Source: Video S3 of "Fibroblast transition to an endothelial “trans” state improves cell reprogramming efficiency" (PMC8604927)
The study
The authors treat adult rat cardiac fibroblasts with lentiviral transcription factors intended to turn them into cardiomyocyte-like cells. They test whether switching on the endothelial factor ETV2 for a limited time before giving Gata4, Mef2c and Tbx5 (GMT) changes the outcome.

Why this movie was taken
It is one of three matching co-culture movies (ETV2 alone, GMT alone, ETV2 + GMT); this is the ETV2 + GMT condition. Two weeks after GMT treatment, the fibroblasts were re-plated onto untreated neonatal rat cardiomyocytes at 1:10; contractility was assessed after about 6 weeks of co-culture. Green marks the vector-treated cells (GMT vectors carry GFP; the ETV2 vector carries Venus, a yellow fluorescent protein). The neonatal cardiomyocytes carry no GFP, so they are not labelled. Single panel, epifluorescence. Green reports vector expression, not calcium. Frame interval, playback speed and scale are not given; whether this clip was recorded under electrical field stimulation is not stated clearly.

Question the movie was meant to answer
Do the green, treated cells show any contractile movement in co-culture, and if so, which cells and with what timing?

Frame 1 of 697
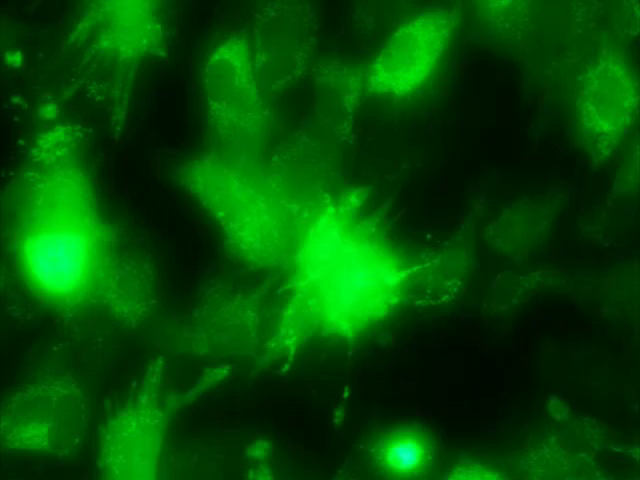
This co-culture pairs adult rat cardiac fibroblasts, pushed toward a muscle fate by ETV2 and then GMT, with untreated neonatal cardiomyocytes. Cardiomyocytes normally contract when an action potential admits calcium, which releases more from internal stores and drives actin-myosin sliding in sarcomeres; gap junctions carry the excitation between neighbours. Fibroblasts lack organised sarcomeres and normally do not beat. The experiment asks whether treated cells now shorten rhythmically, and whether together or separately.

The vector reporters, GFP and Venus, mark the treated cells and show that many still express vector after weeks in culture, at very different levels, perhaps reflecting differing vector dose or promoter activity. Their forms also vary: some are spread, with a visible nuclear outline, while two very bright bodies look compact and are probably thick or rounded up. The brightest central cell sends thin, spiky processes toward its neighbours, probably adhesion or retraction fibres, which would make its edge a sensitive indicator of force. No striations are resolved, but a diffuse reporter would not necessarily reveal sarcomeres.

The cardiomyocytes are unlabelled, so they could lie unseen in the dark areas and tug on treated cells. Active shortening must therefore be separated from passive pulling, and one still frame cannot show either.

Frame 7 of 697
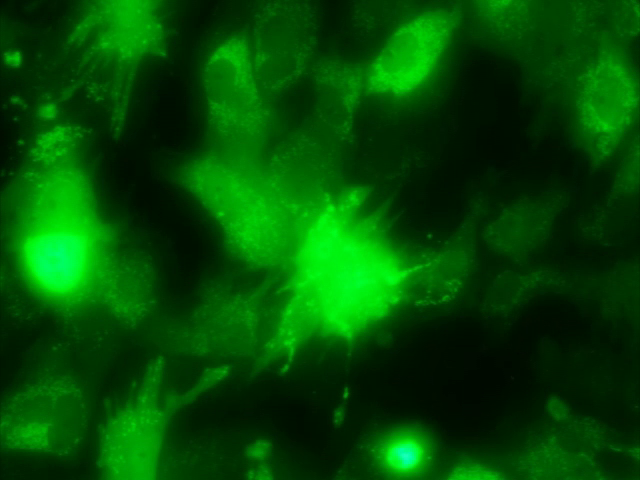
The brightest central cell is already relaxing as the movie opens. Between frames 1 and 7 its upper end and lower foot move apart by about one per cent of its length, and its flanks spread outward too. The bases of its spiky processes and the granules near its edge travel with it, so its adhesions are being stretched back to rest and are not fixed points. Outward recoil this smooth suggests elastic return from a shortening that began before recording, probably as actin-myosin force falls and the stretched cytoskeleton and attachments pull the cell open again. Crawling would not extend all sides at once.

A second treated cell, about two cell lengths away at the edge of the field and fringed with long processes, shows the same outward return at the same time, by a smaller amount. That hints at a common event in both cells. One relaxation cannot show whether these cells make their own force, whether an unlabelled cardiomyocte beneath them was pulling, or whether the event repeats.

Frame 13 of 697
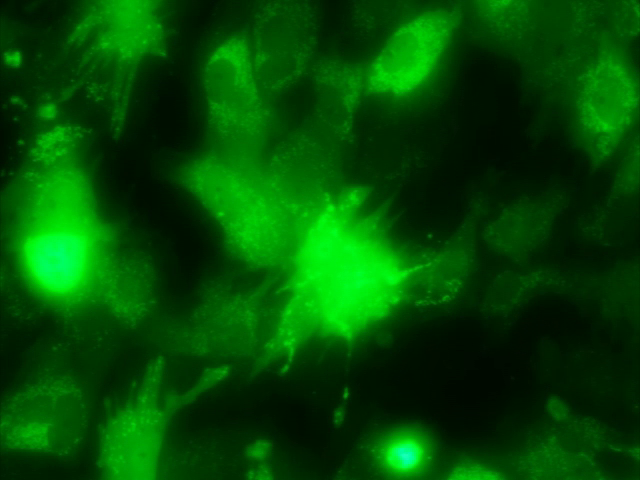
The central cell and the fringed cell finish relaxing and reach their resting length by about frame 13. The last outward drift of the central cell's edge, foot and trailing strand slows to nothing, as expected when elastic recoil comes into balance with steady cytoskeletal tension and adhesion. The return is decelerating, so this looks like the tail of one relaxation.

The granules in the dim cell beside the central cell drift slightly away from it and then settle too. They move as a set with the neighbouring edge, so the dim cell is probably being let go after a passive pull through cell contacts or shared matrix. No granule travels independently, which means the interval is short compared with ordinary organelle traffic and makes quick displacements easier to attribute to force than to migration. The other treated cells show no movement of their own. The two moving cells could now be in the pause between beats, but a single relaxation does not yet establish a beat.

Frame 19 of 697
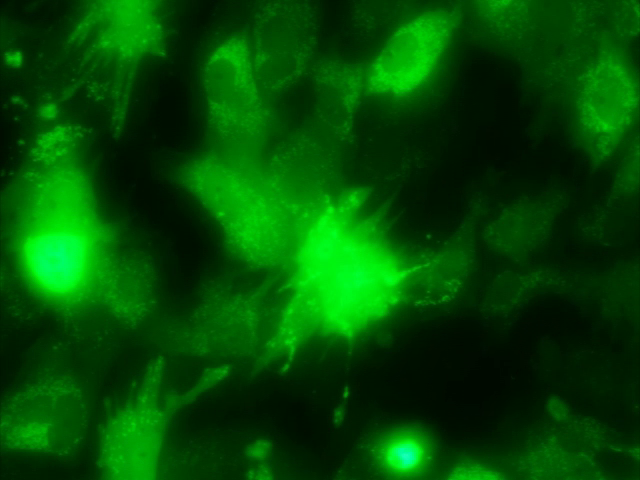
The brightest central cell now contracts. After resting until about frame 16, it shortens abruptly, and by frame 19 it is well into the stroke: its upper end moves down, its lower foot and trailing strand move up, and both flanks move in, all toward the cell's own body. Movement converging on one cell from every side is what internal actin-myosin shortening produces. Simple sideways tugging by a neighbour would shift the whole cell one way. An unlabelled cardiomyocyte lying directly beneath it could still mimic this.

The fringed cell two cell lengths away begins to shorten at the same moment, with no measurable delay, and draws its long processes and the small isolated bodies beside it inward. Those bodies are thus tethered to the cell or its matrix and report its pull. The dim neighbour's granules are dragged a little toward the central cell, as passive tissue would be. Two separated cells starting together suggests a shared electrical trigger, either excitation spreading through cells between them or an external stimulus.

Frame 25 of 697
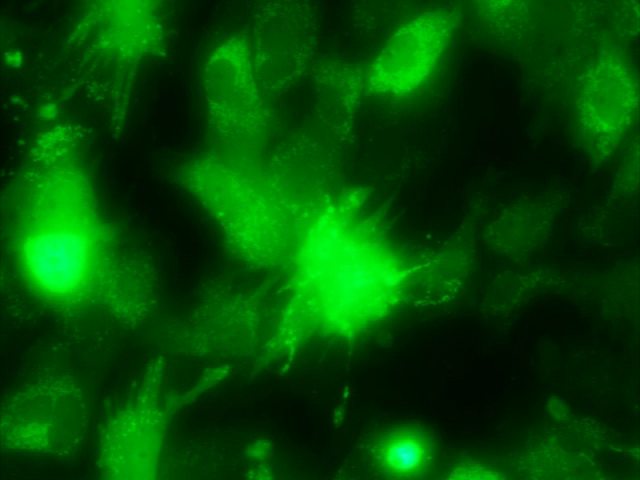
The central cell completes its stroke at about frame 21 and is already half relaxed by frame 25. At the peak its ends have come together by about 2% of its length and its body looks slightly brighter while its margins dim, as expected if a shortening cell thickens and gathers its reporter under a smaller footprint. The shift takes only about four frames and the return is slower. In cardiomyocytes, that order follows from quick calcium release and cross-bridge attachment, then slower calcium removal and elastic recoil; calcium itself is not reported here.

The fringed cell peaks and relaxes in step. The long spike, the trailing strand and the dim neighbour's granules are pulled inward and released with less excursion than the central cell's edge, so force is transmitted through the attachments and fades with distance. The other treated cells show no inward stroke of their own. Together with the relaxation at the start of the movie, this makes the second beat in 25 frames.

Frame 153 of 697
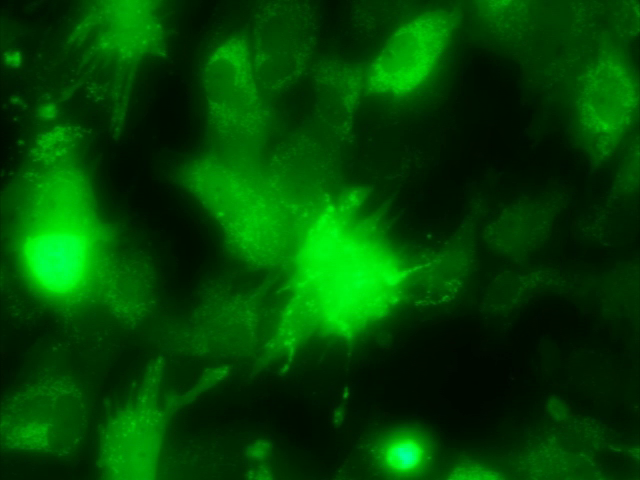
The central cell beats rhythmically: after finishing the relaxation under way at frame 25 it contracts five more times, starting near frames 42, 67, 92, 116 and 140, about 24 frames apart. Each stroke draws its ends, flanks and spike bases toward its body and then lets them return. The last peaks near frame 143 and is still relaxing at frame 153, so each beat fills most of the cycle, leaving only a short rest. Repeated inward shortening from a constant resting length fits muscle-like contraction, probably driven by cycles of calcium release and removal, and is far too fast and reversible for crawling or slow fibroblast tension.

The fringed cell keeps the same beat throughout, starting each stroke within a fraction of a frame of the central cell. Other treated cells do not shorten; those touching the central cell are only dragged slightly toward it. The rhythm is therefore restricted to certain cells yet shared between them, which suggests that both receive one trigger. Unlabelled cardiomyocytes could supply it or add to the force.

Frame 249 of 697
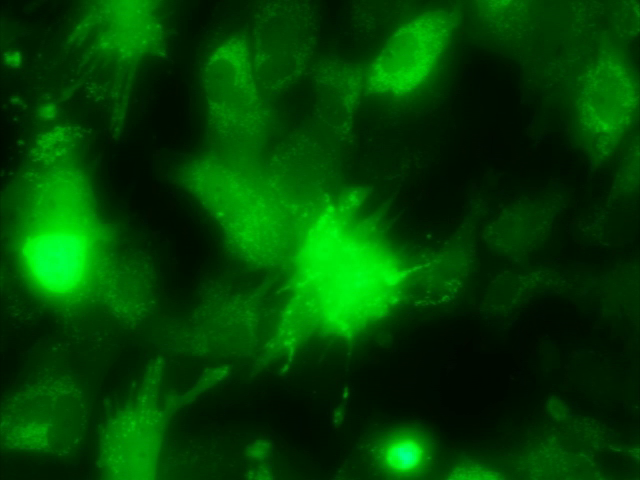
The central cell contracts four more times between frames 153 and 249, starting near frames 165, 190, 213 and 237, so the rhythm of about 24 frames is sustained. In the last of these beats it reaches full shortening at frames 241 to 243 and is about two-thirds relaxed by frame 249. Its upper end moves most, its spike tips and trailing strand roughly half as much, and the neighbour's granules less again. This gradient shows that the pull originates in the cell body and is passed through its processes to the surroundings, stretching adhesions and neighbours that store part of the energy for recoil.

The fringed cell repeats the same pattern around its own centre and in step with the central cell. Each is thus its own site of convergence; neither is simply being towed by the other. Partly assembled sarcomeres would explain this, but they are not visible, and a cardiomyocyte under each cell remains possible. Reporter signal falls by about 5%, probably by bleaching, without changing the beat.

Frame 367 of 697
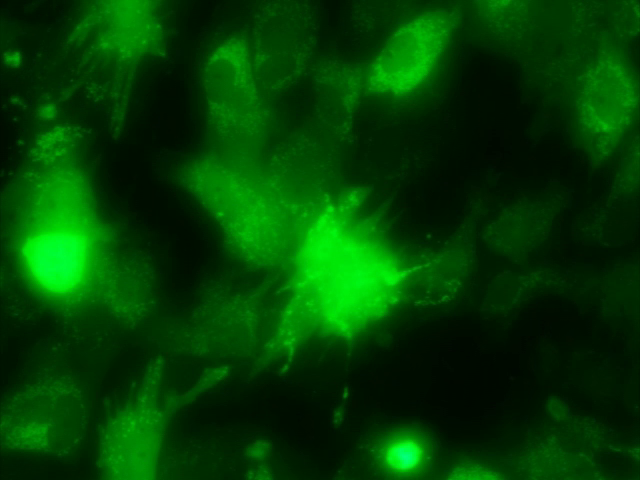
The central cell adds five beats, starting near frames 261, 285, 308, 332 and 356, and by frame 367 it is about 70% relaxed from the last. Full shortening comes at frames 359 to 361. Inward movement takes about four frames from 10 to 90%, the outward return about nine, so relaxation is the slower half of the cycle. In cardiomyocytes this asymmetry reflects the time needed to pump calcium back into stores and out of the cell, and slow return would also suit an immature cell with little calcium-pumping capacity, though stiff adhesions could contribute.

The fringed cell has nearly the same time course and starts with no measurable delay. Intervals in the two cells also lengthen and shorten together from beat to beat, which ties both to one trigger and rules out two independent pacemakers that happen to have similar rates. Neither cell loses attachments or resting length; the reporter dims by about 6%, as bleaching would cause.

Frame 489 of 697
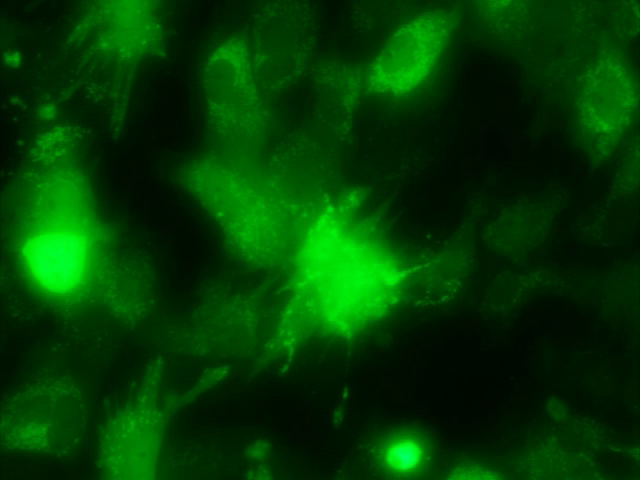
The central cell keeps beating through this stretch, with five contractions starting near frames 380, 404, 428, 455 and 478. Its shift at frames 479 to 481 is the full stroke of the fifth, and by frame 489 the cell is about three-quarters relaxed. The contractions are small but not intermittent: one follows every 23 to 26 frames, and the cell returns close to the same outline each time. Adhesions and elastic structures thus absorb each stroke without stepwise retraction, detachment or crawling.

The fringed cell contracts with every one of these beats. The trailing strand and the dim neighbour's granules are drawn toward the central cell and released in time with it, by less than the cell's own edge, so they behave as passive load. The treated cells lying between the two beating ones show no shortening centred on themselves. If excitation passes from one beating cell to the other, it probably travels through unlabelled cardiomyocytes, or through treated cells that conduct without contracting; a field stimulus reaching both directly is also possible.

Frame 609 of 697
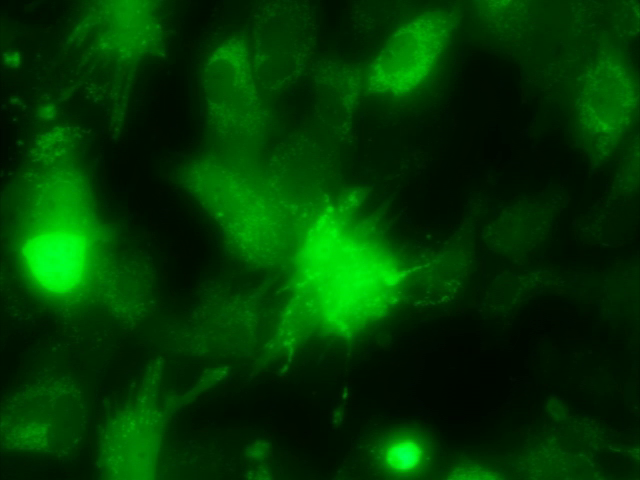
The central cell contracts five more times, starting near frames 501, 524, 549, 573 and 596. The last stroke is well advanced by frame 597, peaks around frame 599 and is about three-quarters relaxed at frame 609. The spacing remains near 24 frames, with no dropped beat and no run-down, so whatever supplies excitation, calcium cycling and ATP has kept pace through the whole series. Reporter signal has fallen further while the stroke has not weakened, which suggests the illumination bleaches the vector's fluorescent protein without visibly harming contraction.

The fringed cell stays synchronous. The elongated cell beside the central one and the dim cell with the looped granules move only slightly toward the central cell at each beat, as neighbours being pulled would. Expression of the reporter therefore does not predict beating: several cells that carry vector stay passive. That would fit incomplete reprogramming in most cells, or beating cells that happen to be the ones best coupled to cardiomyocytes.

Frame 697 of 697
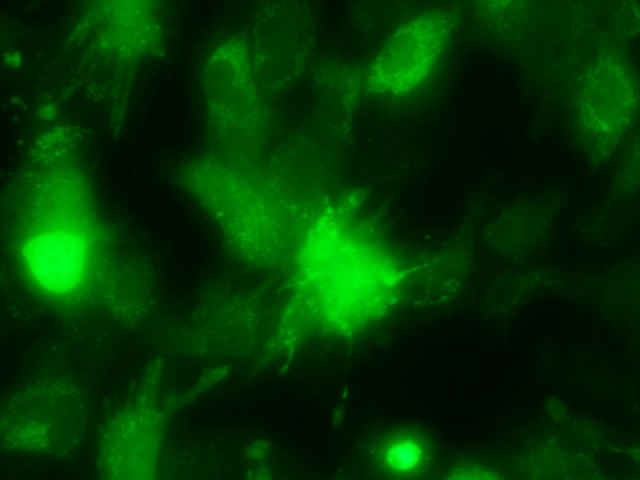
The central cell is contracting when the movie ends. After three further beats starting near frames 620, 646 and 671, it begins another around frame 695 and is strongly shortened in the final frame. The fringed cell does the same in step. The stroke is at least as large as at the start, with the ends still closing by about 2% of the cell's length, so the beat persists without fatigue or loss of adhesion.

For the question asked, two treated cells contract, each toward its own centre, together and about every 24 frames, while the other treated cells in view are passive or only dragged. This supports contractile behaviour in a minority of treated cells, triggered by a common signal. It does not prove that they became muscle: a cardiomyocyte beneath each could shorten and carry it along, and reporter expression shows vector activity only. Simultaneous calcium imaging, sarcomere staining and a label for the neonatal cardiomyocytes would separate active shortening from riding on a neighbour.

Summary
In cardiomyocytes, calcium released during each action potential drives sarcomere shortening, and adhesions and elastic structures then restore length. Two treated cells go through mechanical cycles of this kind throughout the movie: the brightest central cell and a fringed cell about two cell lengths away, at the edge of the field. The movie opens during a relaxation, shows 28 further contractions starting near frames 18 to 671, about 24 frames apart, and ends in another. In each stroke the central cell's ends, flanks and processes converge on its own body, by about 2% of its length, and then recoil. The fringed cell converges on itself at the same time.

Spike tips, the trailing strand and the dim neighbour's granules move less and in step, as passive load. Other treated cells show no shortening of their own. Reporter signal fades by roughly a quarter, probably by photobleaching, while the beat does not weaken.

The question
Largely answered. Two treated cells move contractilely, in synchrony within a fraction of a frame; frames 15–21 and 593–599 show single strokes. Starts are 24.2 frames apart on average (about 23 to 26). The image-compression refresh recurs about every 33 frames, so it does not produce this rhythm. The rate in seconds is unknown. The ETV2-only and GMT-only movies show no such rhythm anywhere, although movements much smaller than those of the central cell could have been missed in them, and each is a single field. Synchrony with the cardiomyocytes cannot be seen, because they are unlabelled. Whether the treated cells generate the force, or ride on cardiomyocytes beneath them, remains open. Convergence on each cell's own centre favours active shortening or a cardiomyocyte directly underneath over a tug from one side.

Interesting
The two beating cells are separated by treated cells that do not shorten, yet they start together and their beat intervals vary together. One trigger must serve both. It could be excitation through unlabelled cardiomyocytes or a field stimulus. The shared unevenness leans slightly toward a natural pacemaker over a fixed-rate stimulus, but uneven frame timing could cause it too. I am confident of the synchrony and unsure of its source. A stimulus log, voltage imaging and gap-junction block would tell.

Only a few treated cells beat. In a similar co-culture of human cardiac fibroblasts given other factors, about 5% of treated cells contracted with the surrounding cardiomyocytes, and none was seen to contract independently (PMC9259667). Most cells here may be incompletely reprogrammed or poorly coupled. Staining for sarcomeric α-actinin and connexin 43 in the same field, and ablating cardiomyocytes under a beating cell, would distinguish these and test for passive riding.

The cycle is asymmetric: the inward stroke takes about four frames and the return about nine. This fits fast calcium release and slower removal, but adhesions that creep back would look similar. I am confident of the shape and unsure of the cause. Calcium imaging with traction force measurement would test it.

